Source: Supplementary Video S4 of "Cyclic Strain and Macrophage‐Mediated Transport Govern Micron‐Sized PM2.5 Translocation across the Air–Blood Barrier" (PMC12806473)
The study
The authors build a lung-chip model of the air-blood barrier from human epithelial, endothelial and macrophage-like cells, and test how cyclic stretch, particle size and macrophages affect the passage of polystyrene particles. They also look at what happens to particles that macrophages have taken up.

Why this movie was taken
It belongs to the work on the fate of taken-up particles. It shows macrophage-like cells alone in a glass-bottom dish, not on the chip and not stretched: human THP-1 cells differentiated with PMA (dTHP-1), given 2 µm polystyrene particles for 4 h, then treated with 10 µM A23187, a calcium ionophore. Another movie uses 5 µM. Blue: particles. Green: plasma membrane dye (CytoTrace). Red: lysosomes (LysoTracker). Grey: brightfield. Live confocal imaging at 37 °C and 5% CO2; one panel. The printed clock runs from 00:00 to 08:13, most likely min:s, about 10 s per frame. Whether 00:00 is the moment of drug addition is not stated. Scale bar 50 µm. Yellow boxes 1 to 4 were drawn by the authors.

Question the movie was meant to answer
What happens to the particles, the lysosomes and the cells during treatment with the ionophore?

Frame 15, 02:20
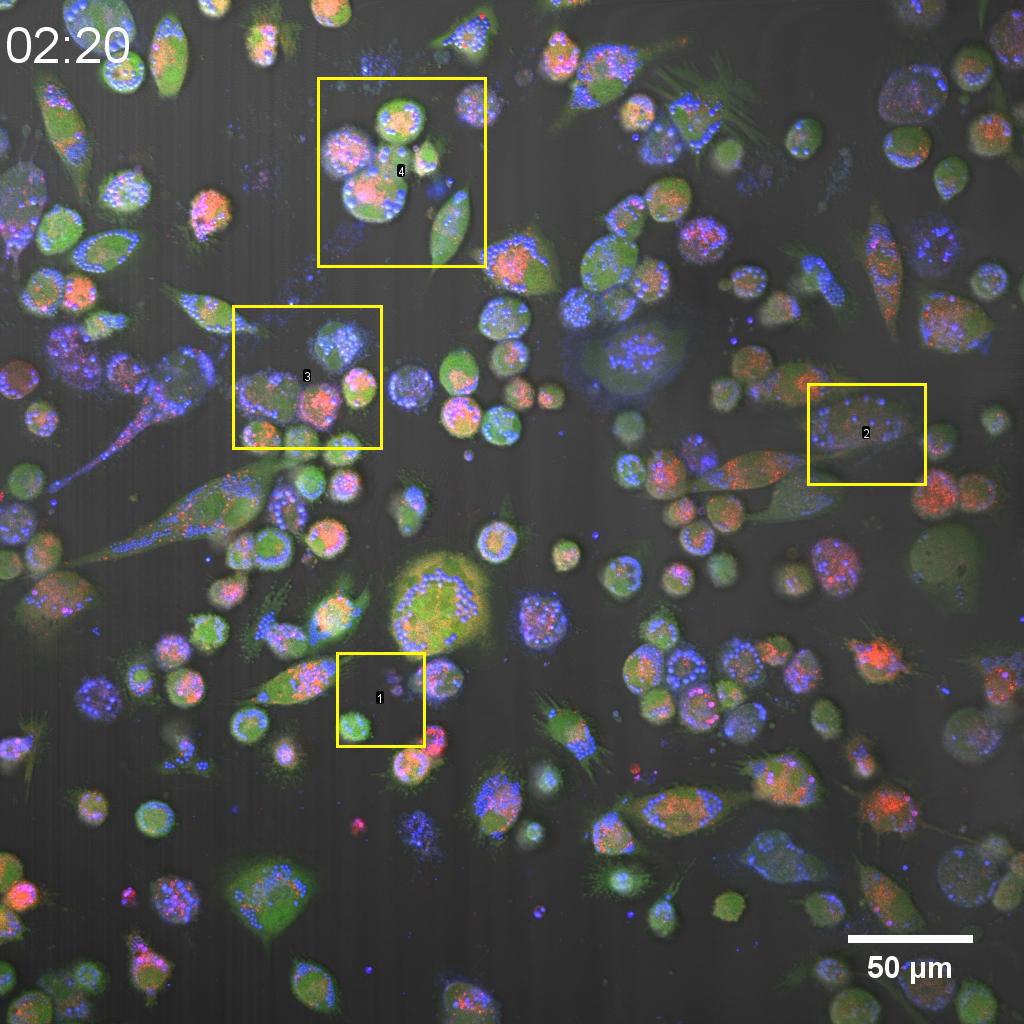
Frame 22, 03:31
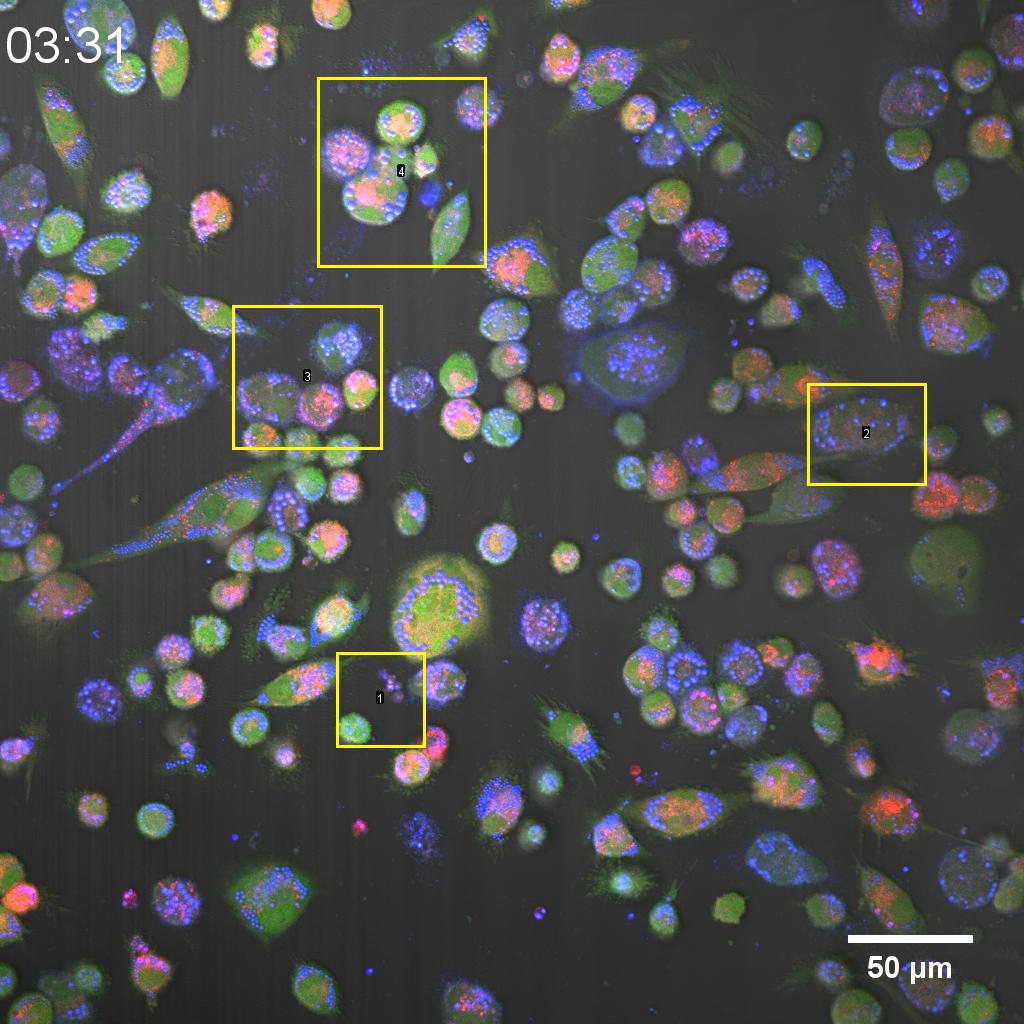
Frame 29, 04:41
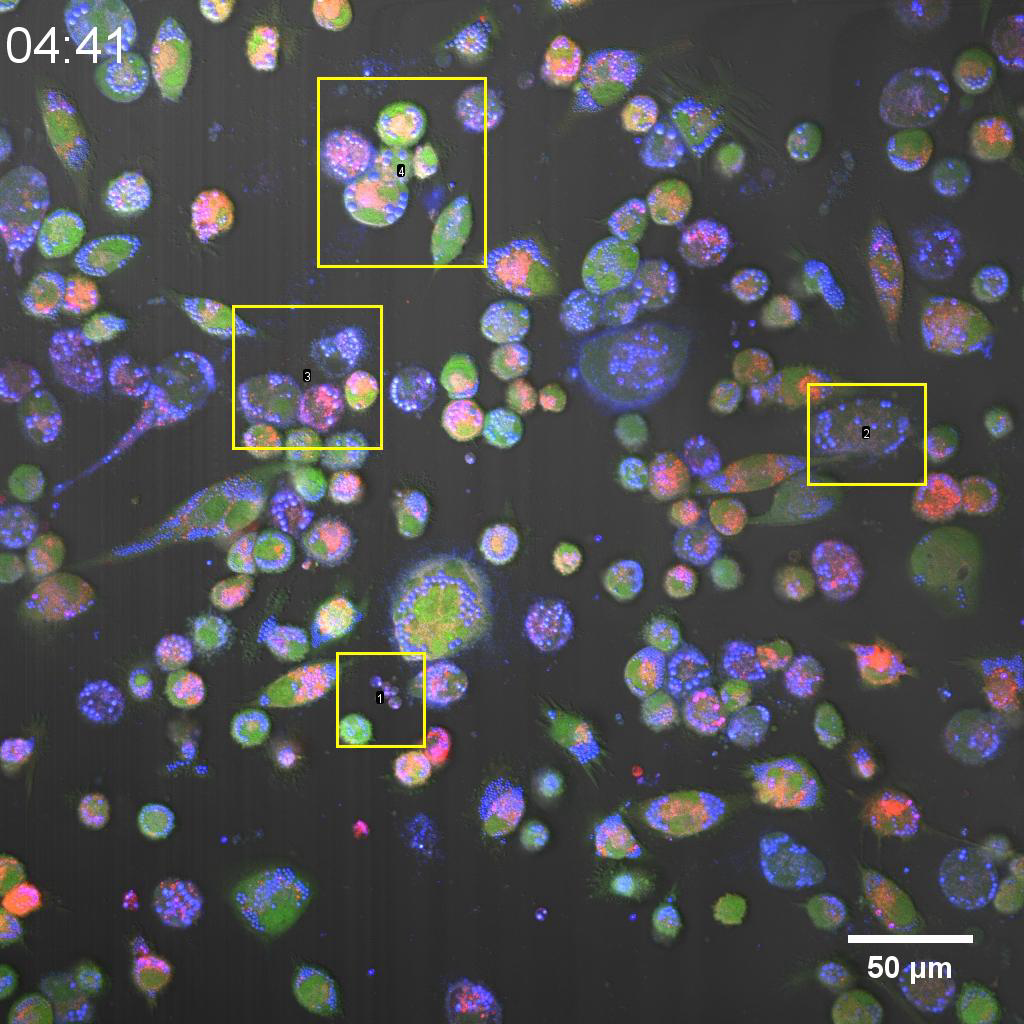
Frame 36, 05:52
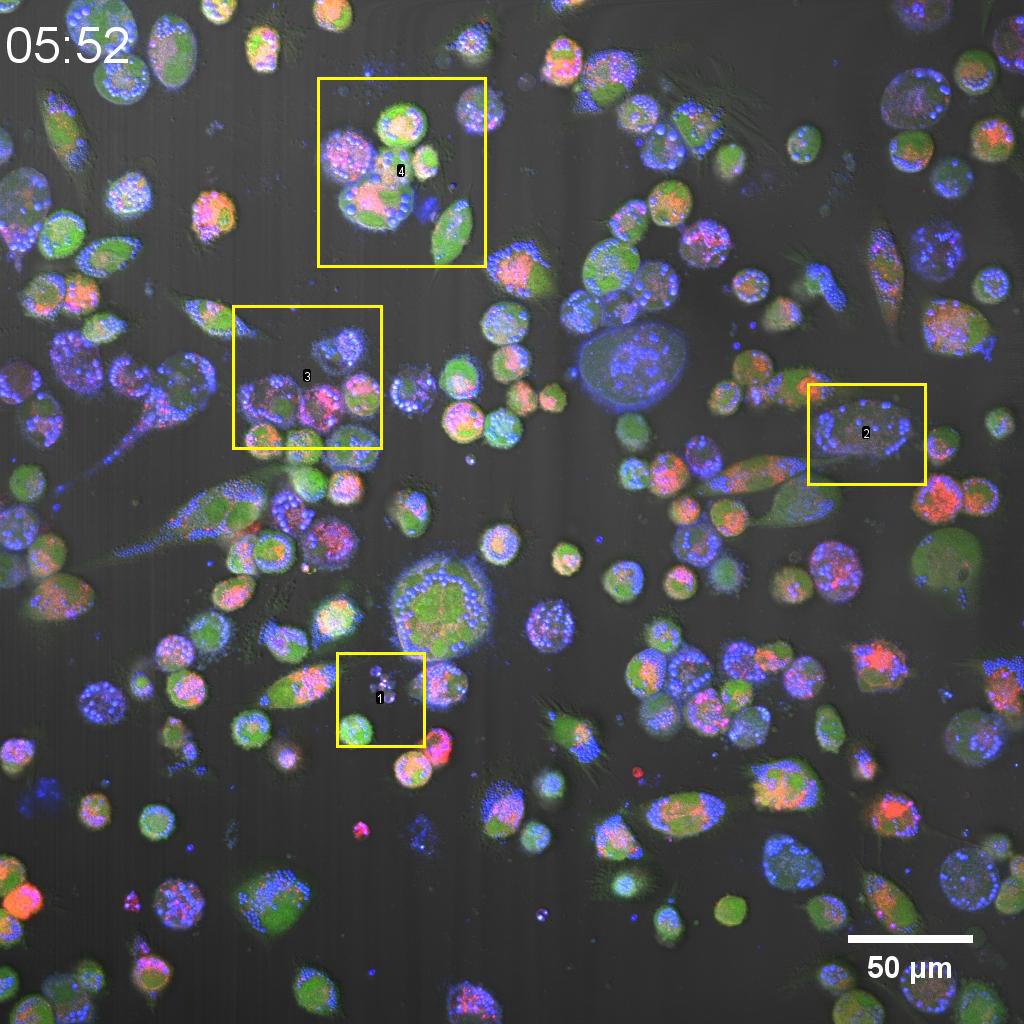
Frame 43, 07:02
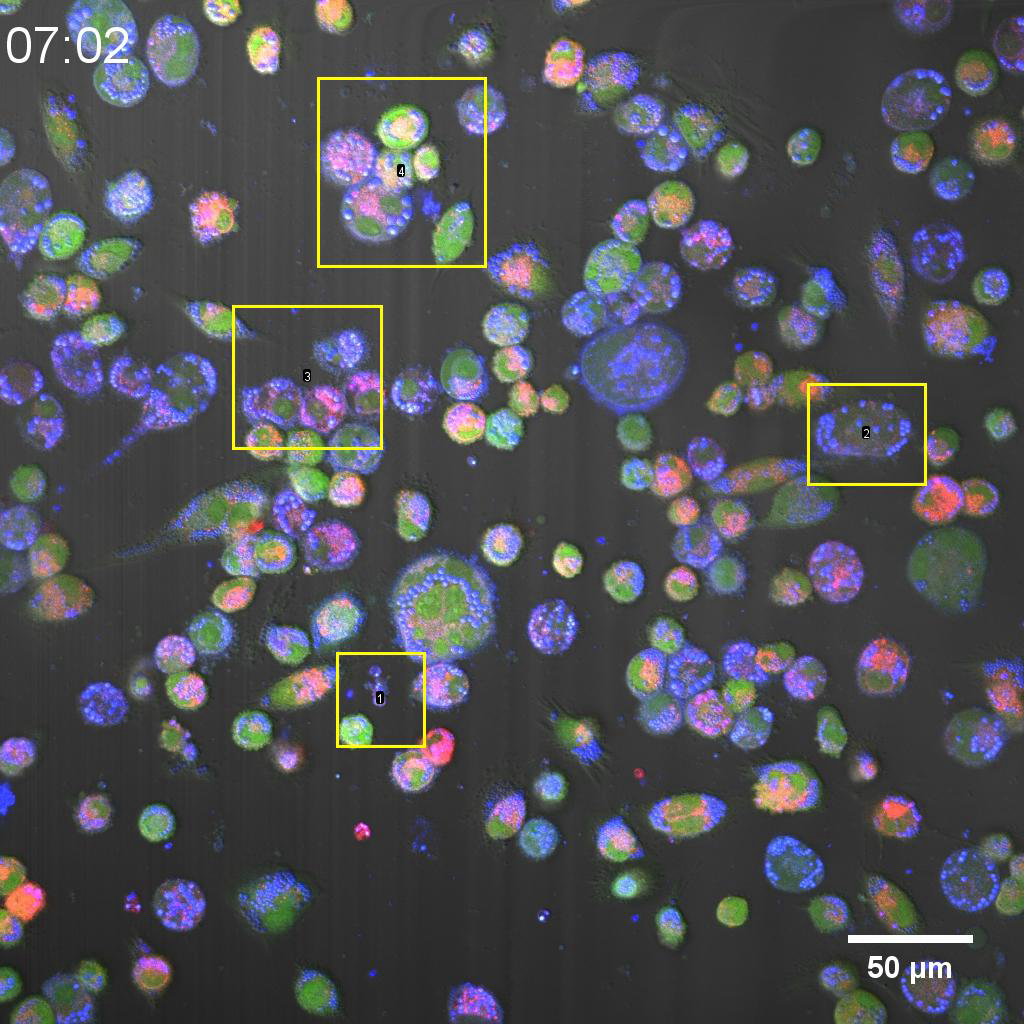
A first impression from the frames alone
Diffuse particle-channel signal seems strongest in damaged cells, as if it reports permeability. Frames: the ballooned cell, with little cell dye or LysoTracker, fills diffusely with particle-channel signal and gains a bright margin; the box 2 cell also gains signal, while the compact round cell in box 1 gains less. Beads cannot fill a body evenly. Known: A23187 has ultraviolet to blue fluorescence. Inference: ionophore partitioning into exposed membranes, leached bead dye binding cell material, autofluorescence or scatter could produce a signal that marks damage. If so, particle-channel intensity would misreport particle content.

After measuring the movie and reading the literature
Some swelling cells gain diffuse particle-channel blue signal
In the 10 µM ionophore movie, 5 of 16 hand-picked cells gained diffuse light between beads in the channel meant to show plastic beads; that this marks damaged cells, and what the glow is, were not established.

The claim that blue, the particle channel, is strongest in damaged cells did not pass its main test. Across 126 fixed regions, raw blue between beads fell where the cell dye fell (median -15.7, n=23) and rose where it rose (+12.6, n=34); aligned to dye loss, blue did not differ from stable cells (p=0.29). Two further aligned tests crashed. An independent damage label does not exist in the movie, so permeability was never tested.

What is seen is narrower. Bead-laden macrophage-like cells in 10 µM A23187 round up or swell and many lose dye. In 5 of 16 hand-picked cells, raw blue rose by at least 15 units beyond any red or green rise; two are borderline and three lost red and green. None of 4 compact dye-rich cells met this, too few to show a difference, with cells and threshold chosen by me. The cleanest case is one cell with few beads: blue climbs 70 to 101 while red and green move by 4 and 2, with a reticulate pattern and rim. Brightfield or focus alone should move all three.

Several results go against a simple damage marker. The box 2 gain is mostly matched by red and green; two dye-losing or pale cells lose blue and a third barely changes; the compact box 1 cell gains 54, though red rises by 48. A compact, nearly bead-free cell and the background do not gain. Focus drifts: 8 of 8 isolated beads lose 83-100% of their signal. The 5 µM movie, 1 of 1 opened, shows no blue filling, but its display and bead load differ.

The cause is untested. A23187 is known to be blue fluorescent, and the paper images at 405 nm and reads supernatant at 405/450 nm. I give the ionophore about 35%, focus and unmasking about 35%, eluted bead dye about 20%; death-related autofluorescence and optical glow share the rest.

The paper's Fig. 5, supplement and the passages read treat blue as particles and do not mention diffuse blue. The nearest paper opened, PMC3188558, shows dye eluted from nanoparticles spreading through cells; what remains new is only this minutes-long gain in some ionophore-treated cells. The modest practical point is that diffuse blue in S4 should not be counted as particles without separate channels, a bead-free A23187 control, ionomycin and a viability dye; a cell-free A23187 blank would check Fig. 5D.

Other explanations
1. Focus, geometry and unmasking, about 35% as the main cause and near certain as a contributor. For: raw blue follows green across cells; red/green loss inflates blue excess (3 of the 5 gaining cells lose red and green); all 8 isolated free beads lose 83-100% of signal by the end, fitting focus loss, bleaching or movement; the ballooned cell comes into view as it swells. Against: the bead-poor cell, B +31 with R +4, G +2.
2. Dye eluted from beads, about 20%. For: labile dye spreading through cells is known (PMC3188558). Against: gain in a bead-poor cell; raw blue gain does not rise with starting bead load (rho -0.24). That cell is not bead-free and dye could come from elsewhere.
3. Blue autofluorescence of dying cells, about 7%. For: worms at death (PMC4931842). Against: other organism, UV excitation; no death label here.
4. Bead glow, scatter or compression blocks, about 3%. For: blue blocks near beads and edge pixels. Against: reticulate signal away from beads in the bead-poor cell.

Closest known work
Nearest opened: PMC3188558 (passages): labile dye eluted from labelled nanoparticles spreads through cells and corrupts uptake readings. Same: diffuse signal that is not particles. Differs: nanoparticles, long incubation, no ionophore, no swelling. Left as new: only a minutes-long diffuse gain in some A23187-treated, bead-laden cells, source unknown.
PMC4931842 (passages): blue fluorescence at death in C. elegans; endogenous, whole animals, UV.
PMC5487341 (passages): A23187 distorts a calcein/cobalt readout by binding cobalt; an ionophore artefact, but not its own emission.
PMC13526941 (abstract only): imaging artefacts with intrinsically fluorescent antimalarials.
PMC8399891 (abstract only): dye leakage from PLGA particles misleads distribution.
No paper on A23187 emission in a particle channel was found in ten title-and-abstract searches; weak evidence of absence.

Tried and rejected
Whole-field blue excess (3.75 -> 12.2): not proof, as in-cell beads sharpen and red/green fall. Blue-excess regressions (rho -0.56 with green-excess change): share terms, biased towards pale cells; raw-blue regressions are biased towards bright cells. In S3 blue excess correlates with green loss even more strongly (rho -0.69) without visible filling, which shows that this measure alone cannot support the claim. Free-bead fading as leaching: focus explains it equally well. S3 as dose control: weak. ROI 'medium2' lay on empty background and the margin ROI partly starts outside the cell. Checks failed and give no result.

